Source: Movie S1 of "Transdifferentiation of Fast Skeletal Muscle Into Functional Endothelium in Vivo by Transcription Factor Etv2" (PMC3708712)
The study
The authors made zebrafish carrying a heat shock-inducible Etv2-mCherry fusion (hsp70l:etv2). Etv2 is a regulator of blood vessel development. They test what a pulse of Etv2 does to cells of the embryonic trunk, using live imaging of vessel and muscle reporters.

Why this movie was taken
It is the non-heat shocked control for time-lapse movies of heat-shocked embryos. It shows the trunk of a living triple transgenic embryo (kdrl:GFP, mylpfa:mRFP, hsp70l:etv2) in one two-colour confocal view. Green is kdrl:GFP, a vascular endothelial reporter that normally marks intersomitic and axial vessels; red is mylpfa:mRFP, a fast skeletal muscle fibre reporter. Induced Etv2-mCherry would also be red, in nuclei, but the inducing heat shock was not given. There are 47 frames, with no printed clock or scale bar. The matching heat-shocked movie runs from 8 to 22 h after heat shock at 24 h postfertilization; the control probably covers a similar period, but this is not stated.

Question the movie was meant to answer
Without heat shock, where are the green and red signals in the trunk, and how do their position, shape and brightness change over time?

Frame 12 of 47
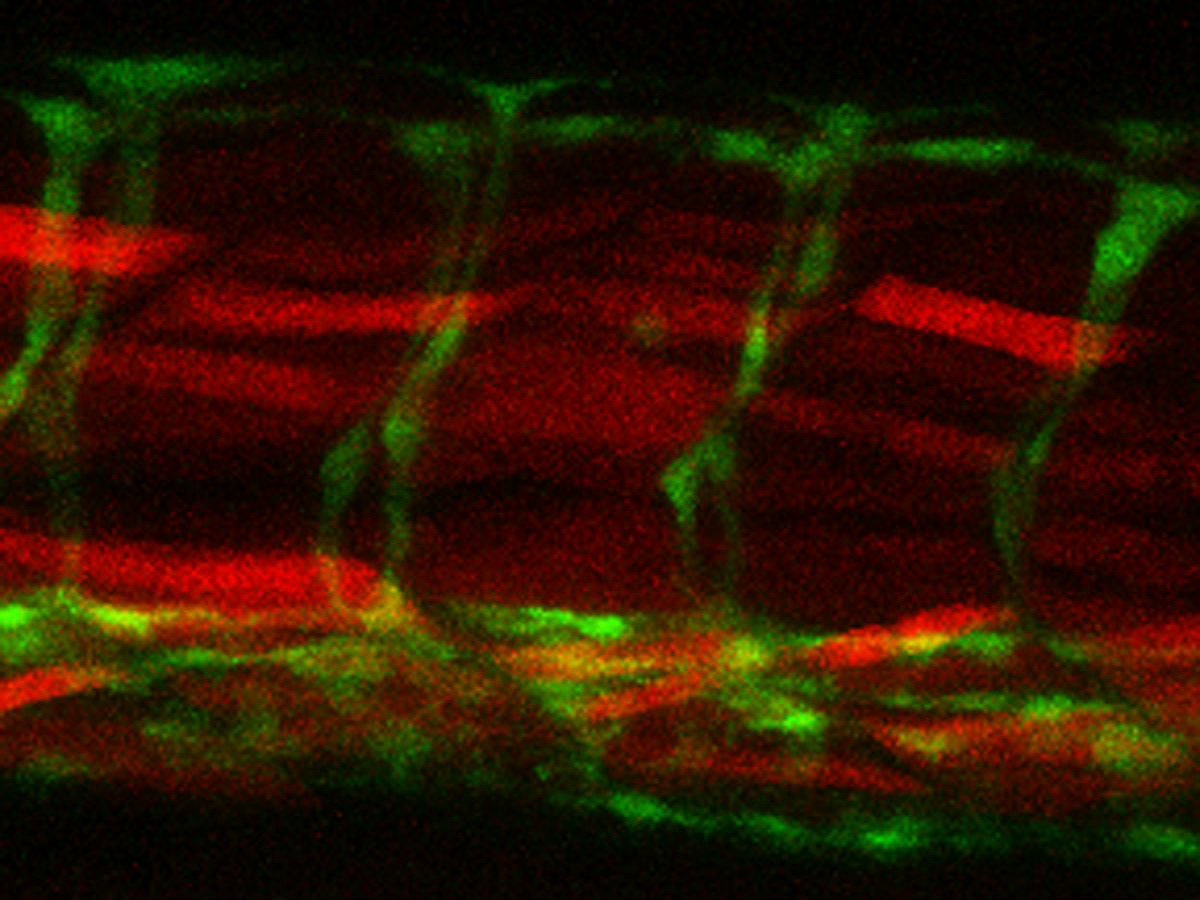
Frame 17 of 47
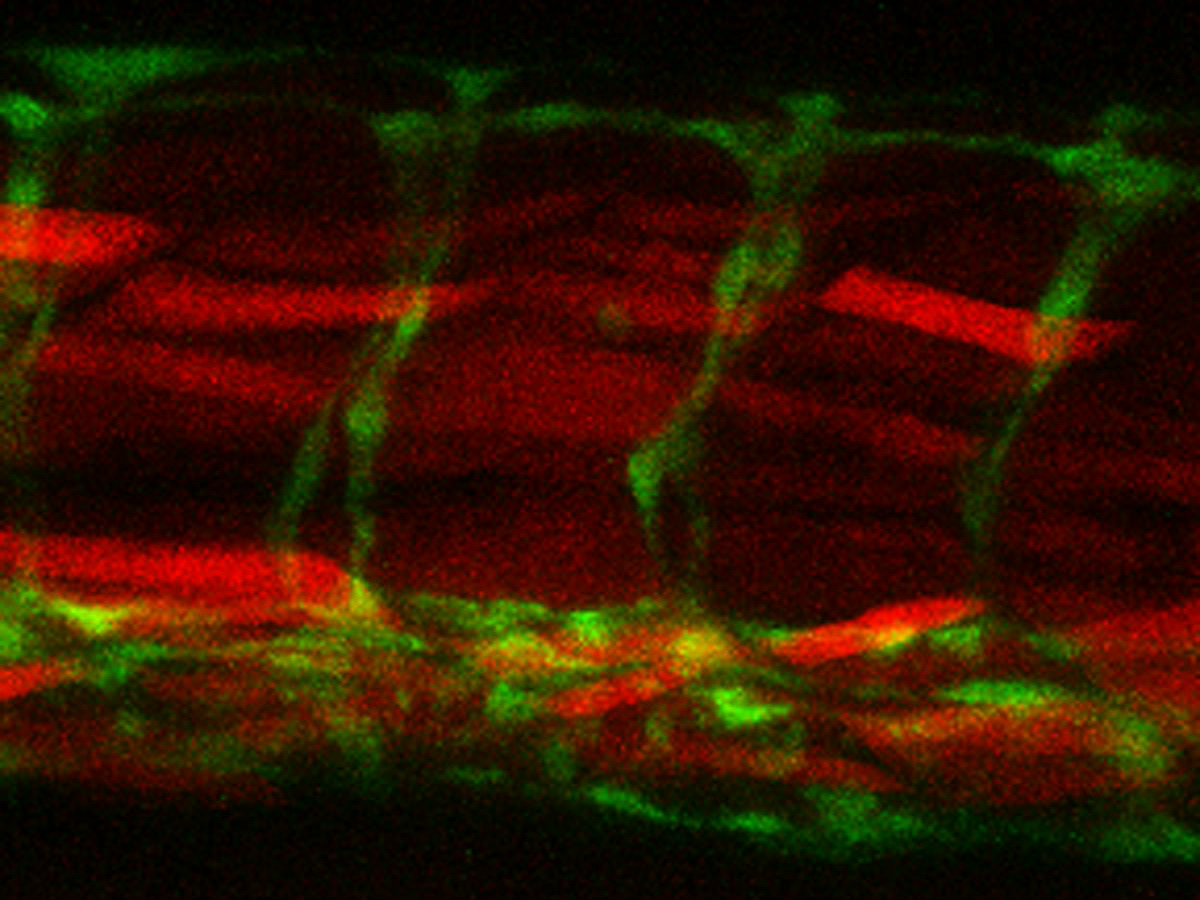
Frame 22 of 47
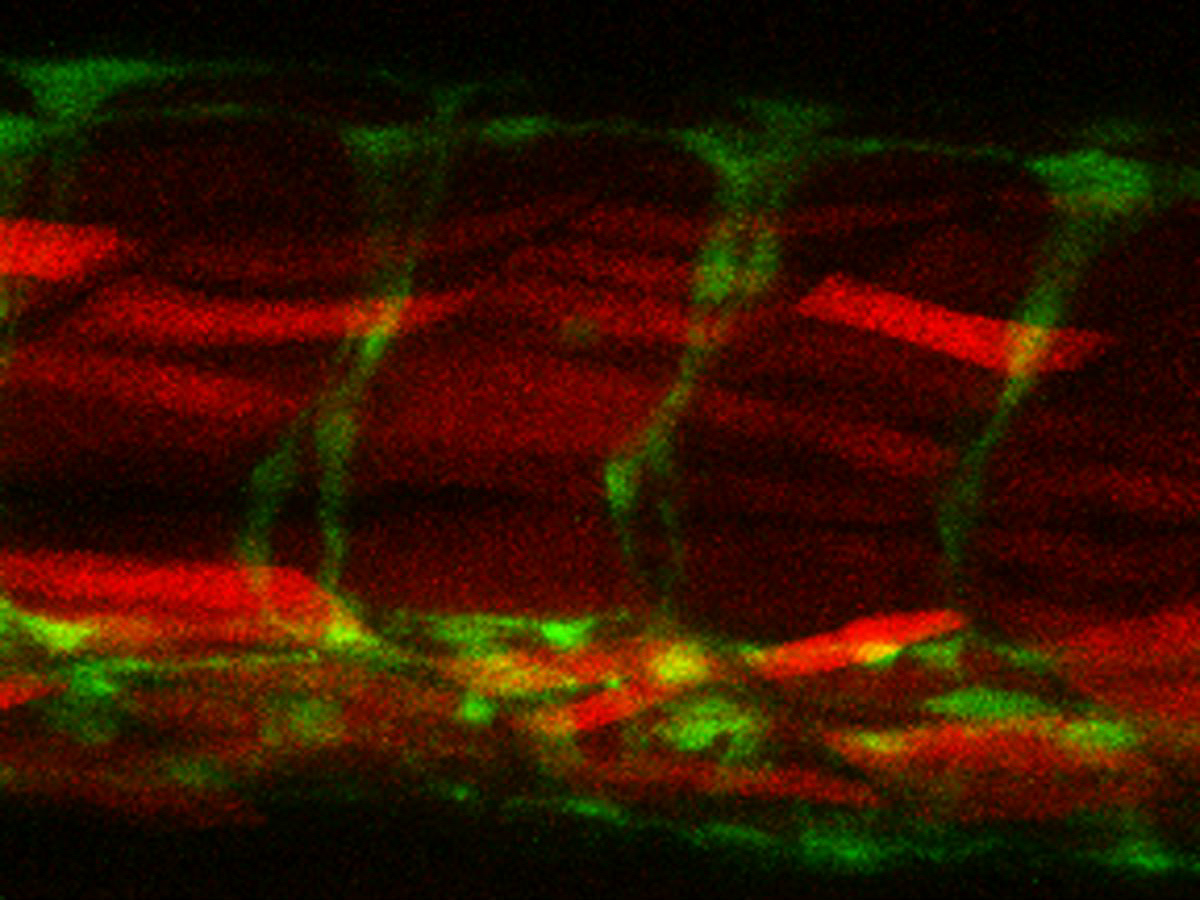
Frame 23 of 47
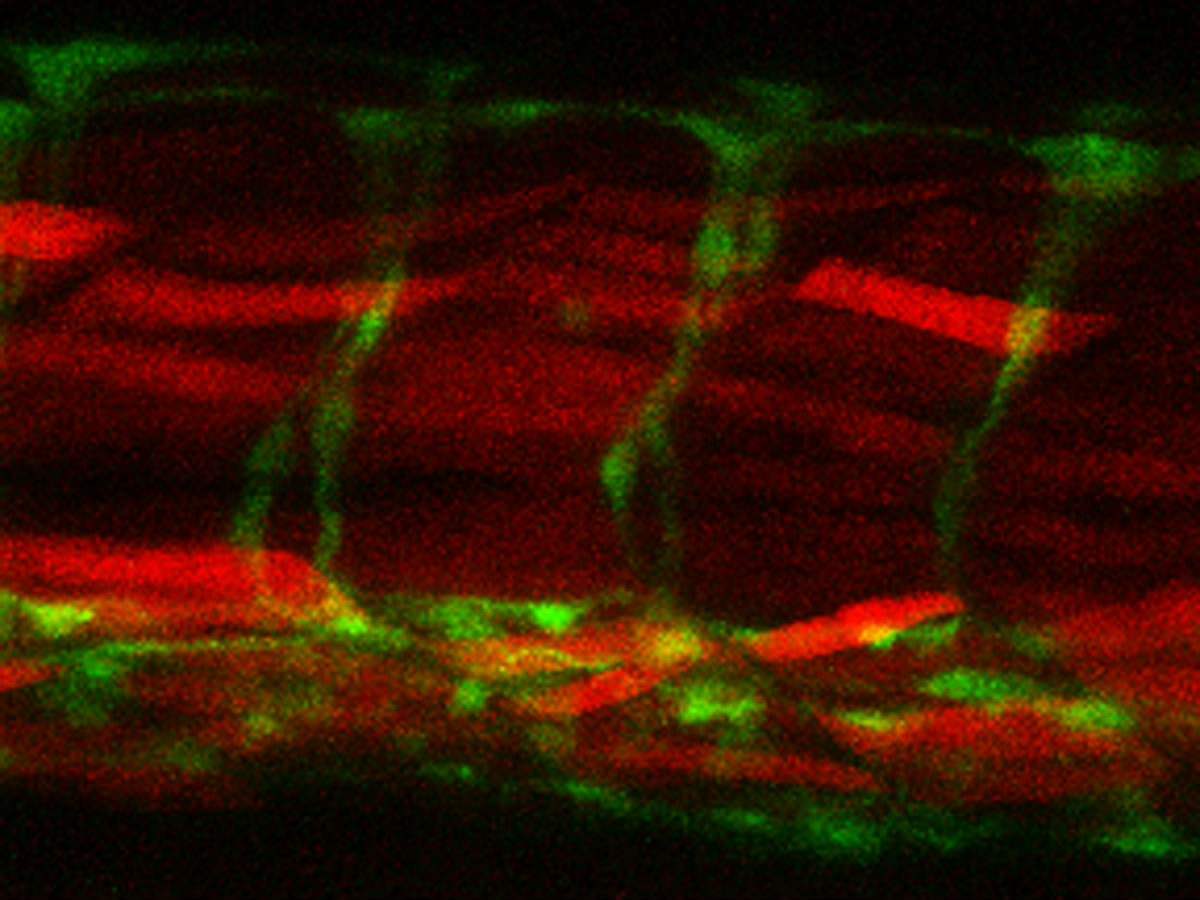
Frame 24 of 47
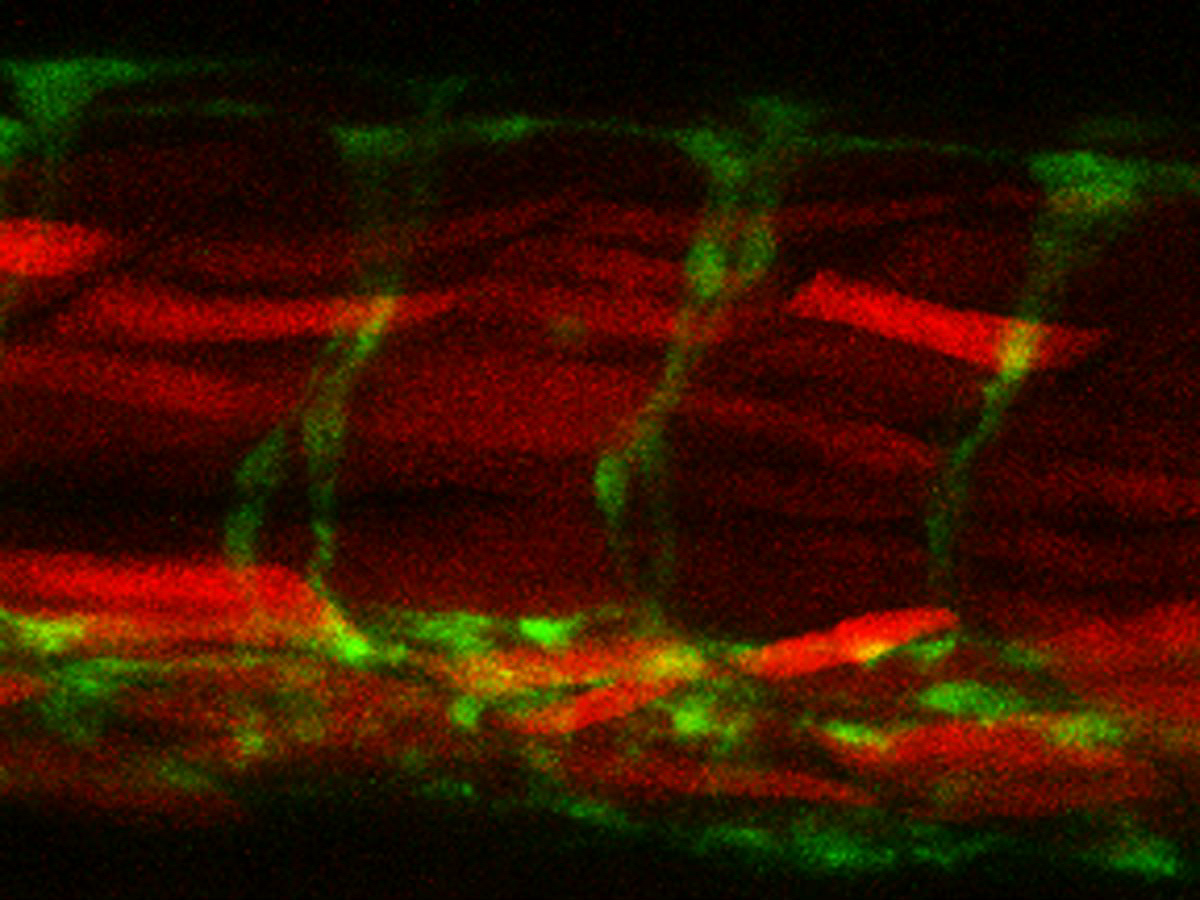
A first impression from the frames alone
One compact, dual-signal cell strengthens its GFP while most intersomitic endothelium dims. Seen: a mixed GFP/mRFP patch becomes distinct around frames 10-14, keeps its place at the fibre end, then becomes rounder and more GFP-dominated, especially from about frame 33. Most intersomitic vessels lose GFP over the same period, so a global gain change or bleaching does not explain the rise. Inference: it could be an endothelial or emerging blood cell rounding up beneath muscle, a pigment cell fluorescing in both channels, a cell moving toward the focal plane, or a muscle-associated cell switching on kdrl:GFP through leaky hsp70l:etv2. The last would matter because this is the uninduced control.

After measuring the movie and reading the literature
A green cell overlapping muscle, not double-labelled
In the one unheated control fish filmed, a single compact green cell near the main trunk vessels gets modestly brighter where it overlaps the tip of a red muscle fibre in the picture, and the red there belongs to the fibre, so the cell is not evidence of muscle turning into vessel.

The worry was a control that is not clean: a cell carrying both muscle and vessel reporters and brightening without heat shock could mean that uninduced Etv2 leaks. This is one cell in one embryo; no second unheated movie exists, and no z-stack, lineage marker or etv2-negative sibling is available. Cell identity and the cause of brightening are untested.

Seen: a compact green cell becomes distinct at frames 10-11 where the tip of a forked ventral fibre overlies the axial vessels, and it remains to the end. Its GFP peak rises about 1.3-fold, 182 to 241, while the intersomitic vessels do not rise. Late saturation makes the size approximate.

The second colour is not tied to the cell. In the frame of the fibre, green roughly doubles from frame 8 to 11 while red stays at 144-148, and late in the movie red slopes smoothly down the fibre tip beneath the green peak. Green and red changes correlate above 0.5 in 0 of 36 consecutive-frame pairs, mean -0.05. Adding artificial red worth 10% of the green lifts the score to 0.13-0.19, and 60% to 0.68-0.76, matching a genuine double-positive cell in Movie S2 (0.63-0.76). Body-linked red is therefore below roughly 10-20% of its green.

Some measurements go the other way. Red at the spot rises from 147 to about 173 in frames 13-25, though most other fibre sites rise by frame 25 and red later falls to 135 as green peaks. Without fibre registration, this body has the highest green/red correlation of nine axial windows (0.31 and 0.20), possibly from shared drift. The claimed rounding shows no trend.

The embryo drifts by 142-169 pixels and ventral red increases, so changed depth may contribute to the brightening.

The best reading is a kdrl:GFP cell of the axial vessel region seen through or beside an unrelated fibre. Round-to-ovoid kdrl-reporter cells leaving the aortic floor are documented (PMC11136496), but neither the floor nor a release can be seen here, so blood emergence is only possible.

The paper says Movie S1 has no GFP/mRFP overlap. As projection, that is not literally so; as co-expression, I found nothing against it beyond the weak counter-signals above. Its unheated controls agree: 0/143 fibres, 0/13 lineage-traced embryos, 0/16 and 0/13 with ectopic kdrl. A muscle cell that had already lost its mRFP is not excluded. The finding is mainly an overlay effect on a modest local brightening.

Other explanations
1. Focus, tilt or drift contributing to the brightening (about 0.4, compatible with the reading above): from f10 to f47 the ISV moves 169 px and ventral fibres 142-146 px; ventral red mean rises 40 to about 70. Against as sole cause: half-maximum area does not shrink. Decisive test (z-stack) not available.
2. Emerging blood stem/progenitor cell (about 0.15 as identity): right region, compact. Against: no rounding trend, no release seen, aortic floor unresolved.
3. Leaky hsp70l:etv2 in a muscle cell (about 0.03): for, the early red rise at the spot and the position at a fibre tip. Against: no body-linked red above about 10-20% of green; no GFP along the fibre unlike S2/S3; unheated controls 0/143 fibres, 0/13 lineage-traced embryos, 0/16 and 0/13 ectopic kdrl. Not excluded for a cell that had already lost its mRFP.
4. Pigment or autofluorescent cell (about 0.04): would give its own red body; none detected. No kdrl:GFP-negative sibling to test it.
5. Green-to-red bleed-through (about 0.02): bright dorsal GFP pixels have red 9-19 against 6-15 in dark areas.
6. Global gain change: rejected, ISVs do not rise.

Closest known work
PMC3708712 (opened): same movie; states no GFP/mRFP overlap in controls; does not describe the body. What is left as new is only that one projected overlap exists in the control movie, which my tests assign to overlay. PMC11136496 (opened, passages): round-to-ovoid and crescent-shaped cells with kdrl reporters leaving the zebrafish aortic floor at about 54-55 hpf; same reporter driver and region; differs in resolved planes and visible extrusion, and in later stage. PMC10495111 (opened, passages): somite-derived etv2:GFP cells round up and leave the dermomyotome around 12-15 somites; differs in being far earlier and not co-expressing myoD. PMC8085226, PMC6687740, PMC13020419 and PMC7271194 seen in search only, not opened.

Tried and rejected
Phase-correlation drift of the ventral band failed around f37; replaced by template tracking of the fibre pair, which agrees closely with the adjacent bright fibre and a dorsal fibre in most sampled frames, with differences up to about 19 px (f22, against the dorsal fibre). Spatial G/R correlation rejected as a test because the fibre edge alone can produce it; replaced by change correlation, checked with an S2 double-positive cell and a spike-in. The S2 cell was not registered, so shared motion may inflate its score; the spike-in does not have that weakness. Body tracking before f10 jumps between axial patches, so no earlier intensity is attributed to the body. Rounding tested, no trend. A check stopped with an error; only its kymograph is used.

